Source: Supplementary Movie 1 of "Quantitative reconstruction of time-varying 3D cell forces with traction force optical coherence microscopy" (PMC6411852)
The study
The authors embed isolated NIH-3T3 mouse fibroblasts in Matrigel containing 1 µm scattering polystyrene beads, image them label-free by optical coherence microscopy, and use bead displacements to calculate the forces the cell exerts on the gel.

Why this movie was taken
It is a check of the image processing, and the time-lapse version of Fig. 2. Three en face planes of one sample are shown: (a) 200 µm above the focal plane, (b) at the focal plane, where the fibroblast lies, (c) 200 µm below. Colours are not fluorescence: red is the computationally refocused image made with phase registration and bulk demodulation, green is the same data without these two steps; yellow means both overlap. The slow scanning axis is left-right. There are 37 frames, matching the protocol of one volume every 5 min for 3 h; no clock is printed. In that protocol the contractility inhibitor cytochalasin D (1 µM) is added just after 30 min (about frame 7). Scale bar 50 µm.

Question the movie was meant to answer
How do the two reconstructions compare at each depth and over time?

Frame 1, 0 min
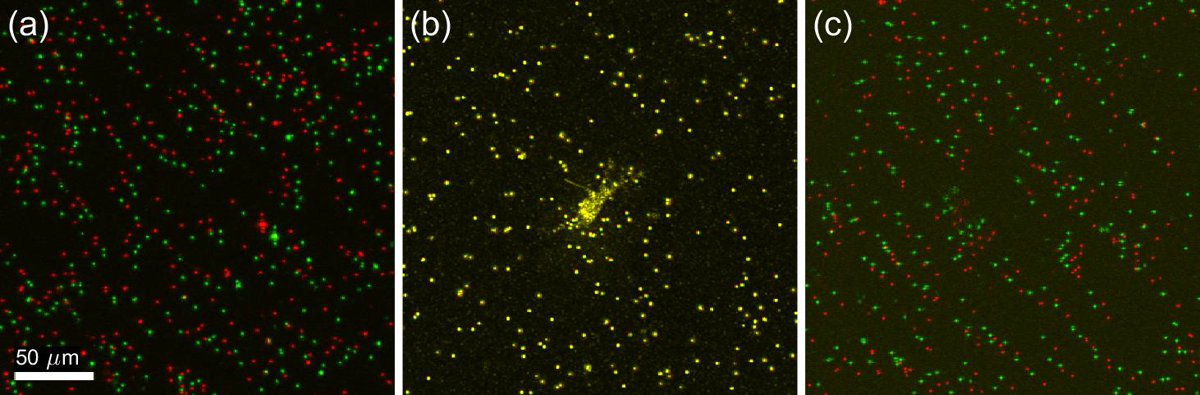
The system is a single NIH-3T3 fibroblast embedded in Matrigel, a soft basement-membrane gel rich in laminin and collagen IV. In such cells, myosin II pulls on actin filaments, and integrin adhesions pass that tension to the matrix, mostly along protrusions. The gel deforms and carries its embedded beads with it, so bead displacement can report force. Cytochalasin D, due just after 30 min, caps growing actin filament ends and disrupts the network, so the strained gel should recoil. Measuring that recoil requires bead positions to be trustworthy at every depth, which this movie tests.

At this point the cell is untreated and already polarised: its granular, strongly scattering body is elongated, and at least one thin process reaches into the gel. The granularity probably comes from organelles and membranes. This shape suits an anchored, contractile cell, but one frame cannot show how hard it pulls.

At the cell's plane the two reconstructions coincide. At 200 µm above and below, each bead appears twice, offset by roughly 10 µm, in opposite directions on the two sides of focus. Both images come from the same data, so the split is a processing difference, not strain, although it is not quite uniform: its left-right part grows from about 5-6 to 8 µm across the field.

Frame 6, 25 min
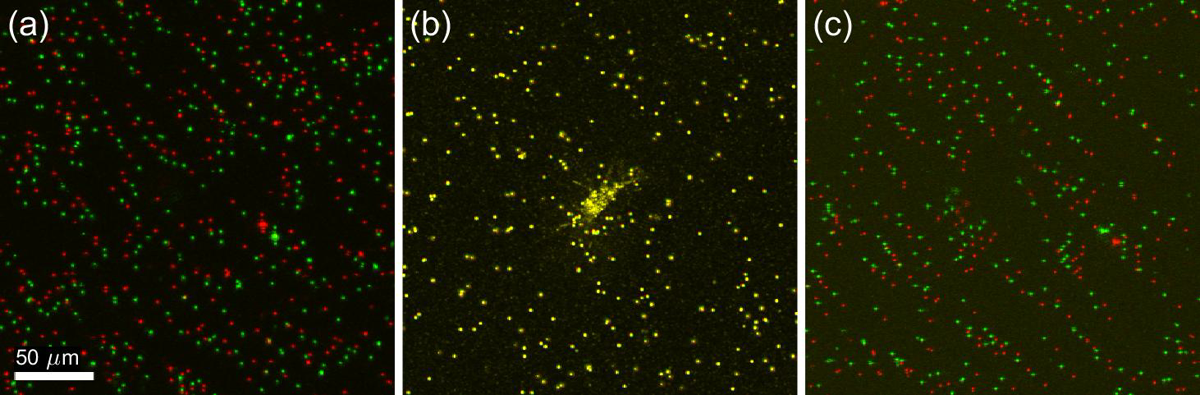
The untreated fibroblast is pulling harder on the gel at one end. Beads around the end opposite the fan-like extensions move about 2-3 µm along the long axis toward the cell body between 0 and 25 min, while beads at the fan-like end stay within about 0.5 µm. Far beads show almost none of this, so it is local strain rather than drift. Rising actomyosin tension passed through adhesions at that end is the likeliest cause, and it gives a baseline of growing, not steady, contraction before cytochalasin D.

The cell also remodels its protrusions. The side process seen at the start fades by 10 min, cannot be made out at 15 and 20 min, and a shorter one shows near the same place at 25 min. Actin assembly and retraction probably drive this, but a process tilting out of this thin optical plane would look the same.

The bead offsets above and below focus persist essentially unchanged while the cell pulls, supporting a processing origin.

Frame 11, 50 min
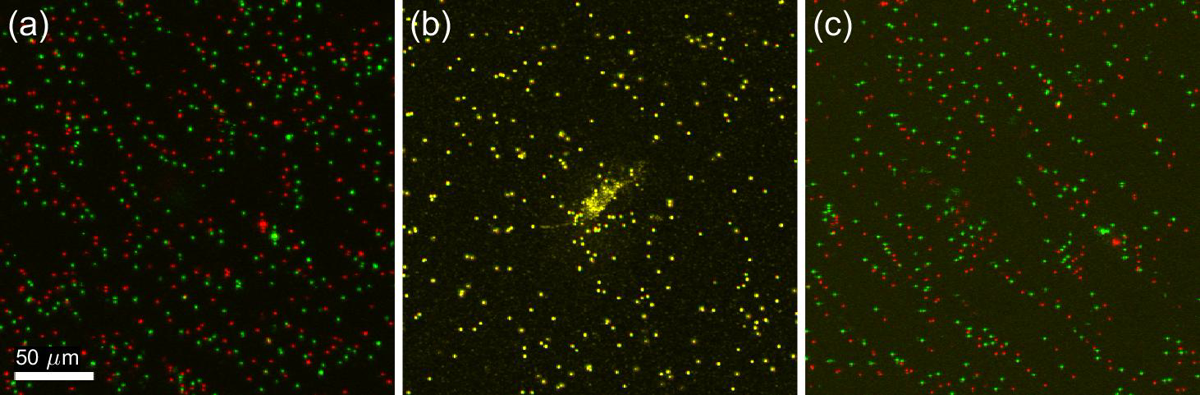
The fibroblast, now probably under cytochalasin D if the dosing followed the protocol, keeps its grip on the gel. Beads beside the end bearing the thin process are still drawn inward, by up to a further 1 µm since 25 min, and those at the fan-like end have eased back by no more than about half a micrometre. Actomyosin tension has therefore not yet collapsed; slow passage of the drug through the gel, or slow loss of the actin network, could explain the delay.

Protrusions change meanwhile. The side process reaches its clearest at 30 min, roughly 15-20 µm long, and is gone from this plane by 35 min. A thin process at the opposite end from the fan-like extensions becomes distinct by 40 min, about 20 µm long, and holds its path through 50 min. Loss of barbed-end actin growth could explain the side process's retraction, but it had vanished before the drug too, and tilt remains possible.

At 200 µm below, a faint granular scatterer is just detectable from about 40-50 min. The reconstruction offsets are unchanged.

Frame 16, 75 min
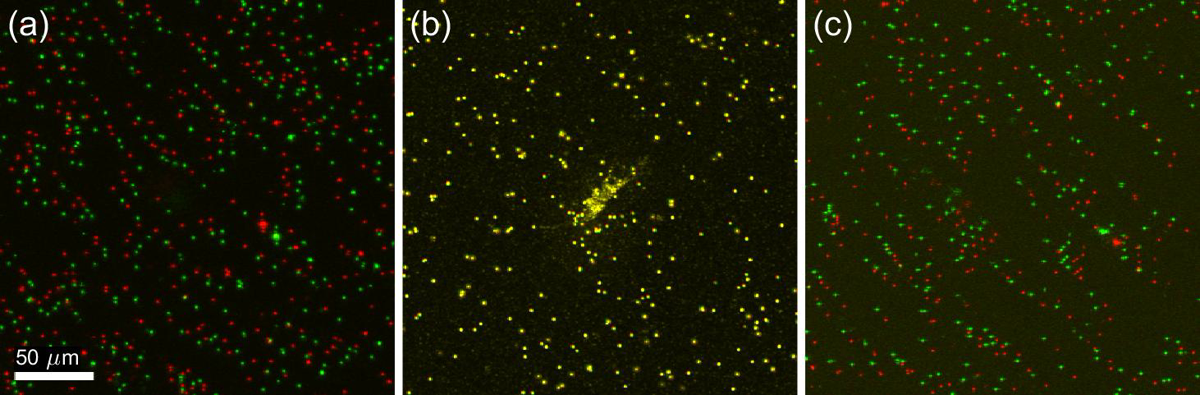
The fibroblast begins to release the gel. Inward displacement of the beads at the thin-process end peaks near 60 min, and from about 65 min beads at both ends move outward along the cell's long axis: by 75 min about 1.4 µm since 50 min at the fan-like end and just under 1 µm from the peak at the other. Far beads scarcely move, so this is elastic recoil around the cell. Beginning about half an hour after the scheduled cytochalasin D, it fits loss of actin-based tension; anchored fibroblast-collagen gels likewise relaxed partly within an hour of this drug (PMC6650198).

The cell keeps its long axis, so tension falls without detachment. Its granules, probably organelles and membranes, are shared between body and arm much as before, with only volume-to-volume variation. The thin process stays on the same path, reaching close to a neighbouring bead through 70 min and looking fainter at its tip at 75 min.

The scatterer 200 µm below stays faint, and the reconstruction offsets are unchanged.

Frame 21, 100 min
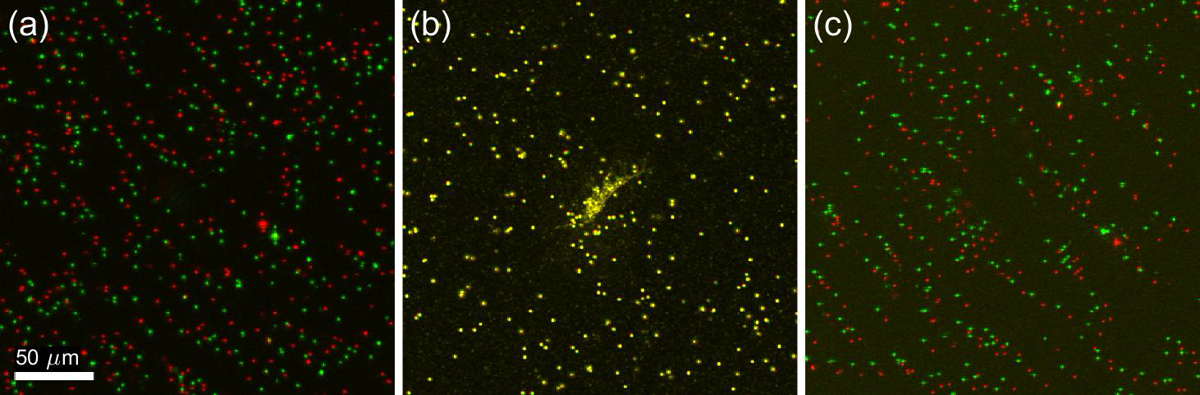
The fibroblast is losing tension quickly. Beads at both ends recoil outward by a further 1.3-1.5 µm in these 25 min, so well over half of the recoil's early peak strain has gone at the fan-like end and about half at the other. The cell's process end moves outward with the gel, by some 2 µm, so it probably remains attached to matrix that is springing back. This is the response expected as cytochalasin D disrupts the actin network that myosin pulls on.

The thin process remains long at 80-85 min, then loses its outer part by 90-95 min and persists as a stub about 10 µm long at 100 min. Retraction of a process deprived of growing actin fits, though tilt through the plane is an alternative. The body meanwhile looks slightly slimmer.

At 200 µm below, the granular scatterer strengthens markedly from about 85 min and is about 7 µm across by 100 min. It is probably part of another cell, unproven; most beads next to it stay in view. Both reconstructions show it with the usual, unchanged offset.

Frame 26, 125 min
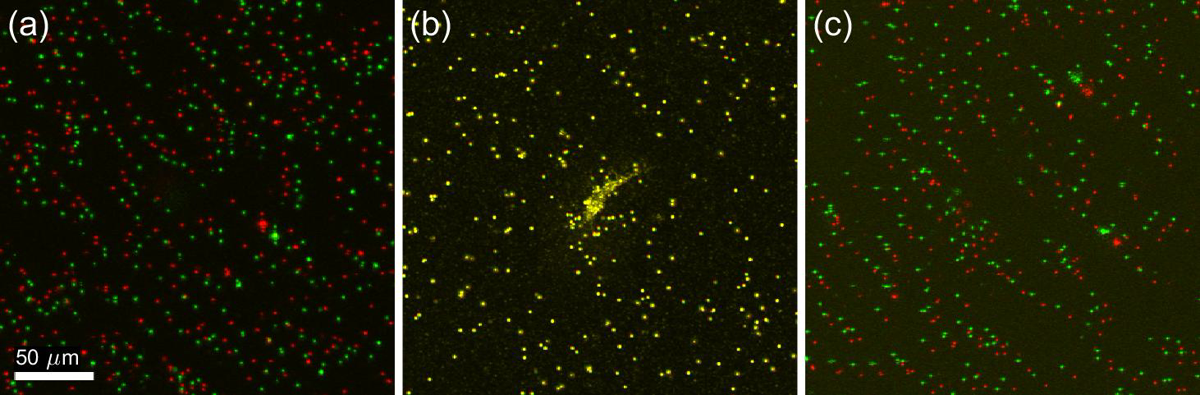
The fibroblast continues to let the gel go, but more slowly. Beads move outward by about another 1 µm at each end, keeping to the long axis, as expected when remaining actomyosin tension decays about an hour and a half after the scheduled cytochalasin D. The cell neither detaches nor rounds up: microtubules, residual adhesions and gel confinement probably hold its shape while force falls, so shape alone is a poor guide to tension here.

The stub of the thin process is still visible at 105-115 min and is lost by about 125 min. The taper toward the formerly fan-like end looks broader around 110-115 min and slender again by 120-125 min, a fluctuation rather than steady retraction; tilt through the plane would look similar.

At 200 µm below, the granular scatterer brightens to about 9 µm across without shifting sideways. Most neighbouring beads remain in view, which favours part of another cell entering the plane or changing shape, although slow vertical gel movement may contribute. The reconstruction offsets are unchanged.

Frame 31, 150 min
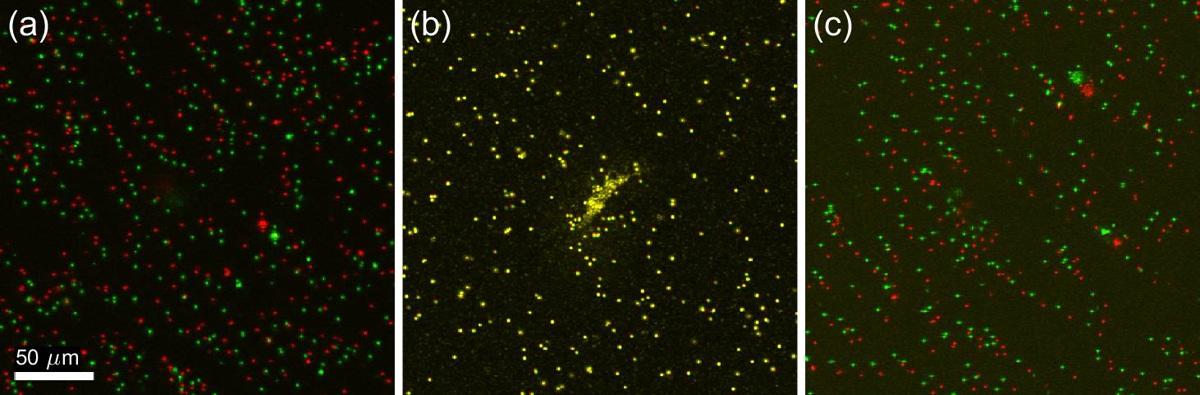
The fibroblast is approaching its relaxed state about two hours after the scheduled cytochalasin D. Beads at both ends still drift outward, by only about 0.5 µm over these 25 min, so the recoil is levelling off and little readily released tension is left. The cell stays anchored and elongated; its taper is slender through 145 min, then looks shorter at 150 min, no more than earlier fluctuations.

At 200 µm below, the granular scatterer becomes brighter, fuller and rounder at about 11 µm across without shifting sideways. A second cell body rising or sinking into this plane, or rounding up as its actin weakens, would both fit. Most neighbouring beads hold position, arguing against gel drift as the whole cause.

Above the fibroblast, a diffuse patch, detectable only very faintly from about 15 min, brightens around 145-150 min; another cell or out-of-focus scatter are both possible. Both reconstructions show these objects, with the usual offset away from focus.

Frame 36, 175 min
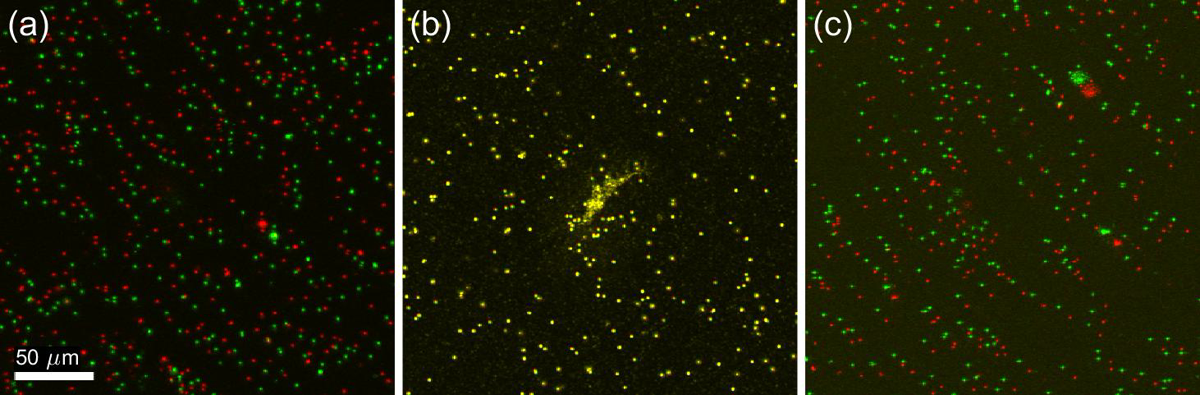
The fibroblast is still elongated and anchored nearly two and a half hours after the scheduled cytochalasin D, and the gel around it has almost stopped moving. Beads at both ends recoil by about another 0.5 µm, nearly all of it before 170 min. The outward movement since about 60 min therefore approaches a plateau, as expected if the drug-sensitive tension is largely spent; any force that remains constant cannot be read from a plateau. Granular signal is shared between body and arm much as at 150 min, so the loss of tension brings no clear collapse of the cytoplasm.

At 200 µm below, the rounded scatterer keeps its place and becomes slightly denser, consistent with a second cell body settling into this plane or rounding up. The diffuse patch above brightens to about 160 min, then fades by 170-175 min; a brief passage or out-of-focus scatter is likelier than a cell settling there.

The reconstructions still agree at the fibroblast and remain offset away from focus, independent of cell behaviour.

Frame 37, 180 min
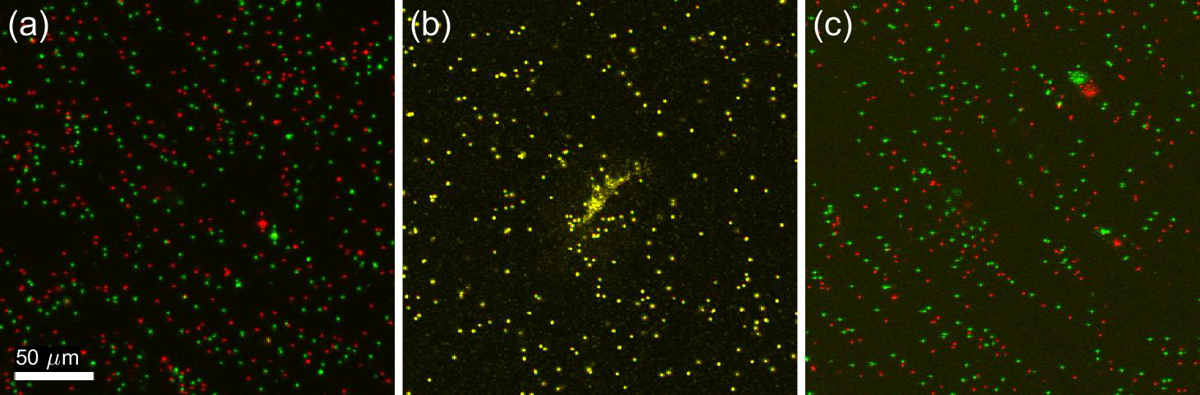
The fibroblast ends the recording anchored and elongated, about two and a half hours after the scheduled cytochalasin D, in a gel that is no longer measurably recoiling: beads at its ends move about 0.1 µm or less in this last step. Only its fan-like end is visibly different. The slender tip there, continuous out to two neighbouring beads at 175 min, now dims short of them, while faint, fine extensions splay around those beads. Thinning cytoplasm over remaining membrane or actin processes could look like this, but a slight tilt would too, and this end has fluctuated as much before.

Since about 60 min, beads close to the two ends have moved outward by about 4.5 µm in total, yet the cell has kept its long axis: it lost pull without losing its shape.

The rounded scatterer 200 µm below, about 12 µm across, is essentially unchanged, and the diffuse one above remains faint. The reconstructions overlap at the fibroblast and stay separated away from focus, as they were before the scheduled drug, so the offset comes from processing.

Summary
A fibroblast in Matrigel pulls on the gel through actomyosin and integrin adhesions, and the beads report the deformation. From 0 to 30 min the untreated cell increases its pull at one end: beads there move about 2-3 µm toward it, while those at the fan-like end barely move. Inward displacement at that end still creeps up after the scheduled cytochalasin D, peaking near 60 min. From about 65 min beads at both ends spring outward along the long axis, fastest until about 100 min, slowing by 150 min and nearly still by 175-180 min. The total is about 4.5 µm near each end and little far away. This is the recoil expected as actin-based tension is lost, though without a vehicle control the drug's role is inferred. A side process comes and goes and leaves the plane by 35 min. A thin process at the pulling end is distinct from 40 to 85 min, shortens from about 90 min and is lost by about 125 min. The cell slims slightly but never rounds up or detaches, probably because microtubules, residual adhesions and gel confinement hold its shape. At 200 µm below, a granular scatterer, probably another cell, is faint from 40-50 min, strengthens from about 85 min and is rounded and about 12 µm across by 180 min.

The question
The movie answers the comparison clearly at the three depths shown. The reconstructions coincide at the fibroblast, and bead recoil there reads nearly the same in both. At 200 µm away each object appears twice, separated diagonally by about 10-11 µm, with the direction reversed between the planes above and below. This offset is stable through the recording, to within about 0.3 µm on average. It is not quite uniform within a plane: the part along the slow axis grows from about 5-6 to 8 µm across the field. The reversal suggests a depth-dependent lateral shear with some distortion, although three planes cannot define its form. The movie only partly addresses accuracy: without a known bead position, it cannot show which reconstruction is correct. A constant offset would largely cancel in displacements, but bead positions relative to the cell would still be wrong.

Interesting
First, the fibroblast loses most of its measurable pull yet keeps its long axis. I am confident of the recoil and the persistence, less so of the cause. Shape may depend on microtubules or gel confinement more than on tension. Nocodazole with and without cytochalasin D, plus actin imaging and a vehicle control, would test this.

Second, the gel begins its clear recoil only about half an hour after the scheduled dose, after the pull at one end had still been rising. Slow drug diffusion through the gel, gradual actin loss or slow gel relaxation could set the delay. In the study's displacement movies, which mark the inhibitor present from 35 min and use the final volume as reference, displacements around three cells also shrink over the following hours. A labelled tracer for drug arrival and live actin imaging would separate these.

Third, the granular scatterer below enters and rounds up while most neighbouring beads stay in view. A second cell may be moving vertically or losing its protrusions; cell identity is probable, the mechanism uncertain. Other beads in that plane are slowly replaced, so vertical gel movement may contribute. Full-depth volumes with a membrane or nuclear label would decide, and show whether its forces reach the first cell.

